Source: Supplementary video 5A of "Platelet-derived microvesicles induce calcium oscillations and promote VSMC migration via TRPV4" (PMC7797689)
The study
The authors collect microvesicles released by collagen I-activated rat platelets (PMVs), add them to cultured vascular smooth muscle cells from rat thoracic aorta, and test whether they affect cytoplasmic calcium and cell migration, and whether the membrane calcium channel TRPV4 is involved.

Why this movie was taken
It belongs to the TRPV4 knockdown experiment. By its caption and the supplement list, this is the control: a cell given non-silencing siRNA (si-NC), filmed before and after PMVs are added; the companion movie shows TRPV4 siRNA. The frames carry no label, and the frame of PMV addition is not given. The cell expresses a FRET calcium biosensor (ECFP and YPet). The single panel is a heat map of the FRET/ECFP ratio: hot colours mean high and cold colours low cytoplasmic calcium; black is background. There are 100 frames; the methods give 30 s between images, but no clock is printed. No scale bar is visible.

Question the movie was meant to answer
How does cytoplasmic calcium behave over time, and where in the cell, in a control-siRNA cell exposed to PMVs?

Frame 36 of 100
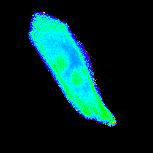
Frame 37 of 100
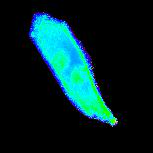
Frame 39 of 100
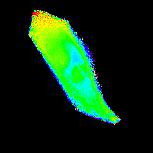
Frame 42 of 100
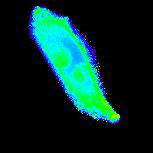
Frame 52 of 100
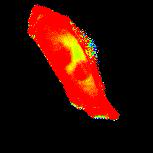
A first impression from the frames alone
The dominant firing end switches from narrow to broad within about 30 s, just before a nearly whole-cell rise. Almost every burst is strongest at the broad end, but at frame 46 the narrow end saturates and grades down through both presumed nuclei, while spots at the broad rim are also high and the middle is lowest. By frame 47 only the broad end is hot, and at 48 nearly the whole cell is high. Two separate excitable sites, one at each end, would explain a dip in the middle at 46. They could be coupled, so that one end triggers the other, or driven by a shared signal such as IP3. A simpler alternative is geometry: thin ends have more membrane per volume, so uniform entry raises calcium more there. Geometry alone does not easily explain why the stronger end changes.

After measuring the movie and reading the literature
Calcium bursts can change ends between two frames
In one muscle cell exposed to platelet vesicles, 1 of 12 raised-calcium frames was strongest at the narrow end and the next frame was strongest at the usual broad end; images 30 s apart cannot show whether these were separate events or one passing wave.

The question is whether calcium bursts in a control-siRNA muscle cell exposed to platelet microvesicles can move from one end to the other within a frame. The deciding tests, fast imaging along the axis and local stimulation, do not exist here, so cause and coupling are untested.

The switch is in the pixels. Frame 45 is quiet. At 46 the narrow end is largely saturated while the broad end and middle are about equally raised. At 47 the narrow end is at its quiet level and the broad end is high. At 48 nearly the whole cell is high; at 49 it is quiet. It is one event: 11 of 12 elevated frames lean to the broad end and 1 to the narrow, with frame 52 too saturated to rank. Outlines support the local frame order.

Part of the reading fails. The trough in the middle at 46 is mostly the perinuclear zone, which is also low at rest. With the quiet level removed, the rise is flat from the broad side to mid-cell and then climbs toward the narrow end. Other frames go the other way: 56 has a small second rise at the narrow end, and 50 a weak narrow-only rise below threshold. These mildly favour two sites.

Geometry is a poor cause of the change: in 7 of 8 broad-led frames the thin end rises no more than the middle, frame 56 being the exception, and shape hardly differs between 46 and 47. Either end leading, with strong broad-end preference, is the simplest reading (about 55%). One wave caught late is a serious rival (about 30%).

Among five other movies, one (4C) shows the leading end changing, once and many frames later; none shows the fast switch. The knockdown movie lacks saturating bursts, but the same measure still flags six weak frames at one end, so it is not a clean negative.

The paper averages over the cell and does not report ends. Fig. 5B appears to use frames 38, 52 and 48 in that order, contrary to the file. The file also seems wrongly cut: frame 100 runs smoothly into frame 1, while 15 to 16 is a break, so frames 1-15 probably belong at the end. Frames 46-48 are unaffected.

Multiple initiation sites and colliding waves are known in vascular muscle, for store release after endothelin. What remains is one example of a fast change of leading end in one microvesicle-treated cell.

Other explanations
(a) One travelling wave, usually from the broad end, caught late at 46; about 30%. For: a wave crossing in seconds is invisible at 30 s; the broad tip is still raised at 46. Against: no elevated frame peaks mid-cell in this movie, 11:1 dominance, smooth gradients rather than fronts.
(b) Geometry, thin ends amplifying uniform entry; about 5% as cause of the switch. Against: narrow rise is no more than mid rise in 7 of the 8 broad-led frames 38, 39, 41, 44, 47, 56, 61, 64, and shape hardly changes from 46 to 47. For: frame 56 is the exception (.14 vs .09), and it could add to secondary rises.
(c) Acquisition: FRET and ECFP are taken through a filter changer, so a fast change can distort a ratio image; about 10%. Unlikely to saturate opposite ends in turn, but untestable without raw channels.
(d) Frame scrambling near 46: no support.

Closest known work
Nearest opened: PMC3567057: vascular muscle calcium waves travel from an initiation site; it cites Iino's asynchronous waves in both directions along fibres, and in some cells shows several independent SR depletion waves that collide. Same: more than one initiation site in a smooth muscle cell. Differs: IP3-receptor store waves after endothelin-1, routinely near the nucleus. Left as new: one example of the leading end changing within one 30 s frame in a PMV-treated cell.
PMC7797689 (opened, source): same data, whole-cell averages. PMC3967686 (opened): urethral interstitial cell waves; no end switch in the passages read. PMC11048225 (opened): FRET calcium in airway muscle with PDGF, by organelle; no end switch in the passages read. PMC3765507 (abstract only): elementary TRPV4 calcium signals, endothelium. PMC7593626 (abstract only): front-rear calcium gradient in myoblasts.

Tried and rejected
Two-site dip at frame 46: removed by baseline subtraction. Geometry as cause of switching: disfavoured, with frame 56 as exception. Global display jump: rejected, since opposite ends change in opposite senses from 46 to 47. Local order error: no support. Side result, inference: frame 100 runs into frame 1 as smoothly as neighbours (difference 3.99 vs late-movie mean 4.64; overlap .96), while 15 to 16 is a break (28.1; overlap .32, .74 after alignment). Frames 1-15 probably belong at the end, making 16-35 (20 frames, nominally 600 s) the baseline, consistent with the rise near 600 s in Fig. 5C. There is a smaller step at 35-36 (overlap .91 after alignment). This does not change 46-48.

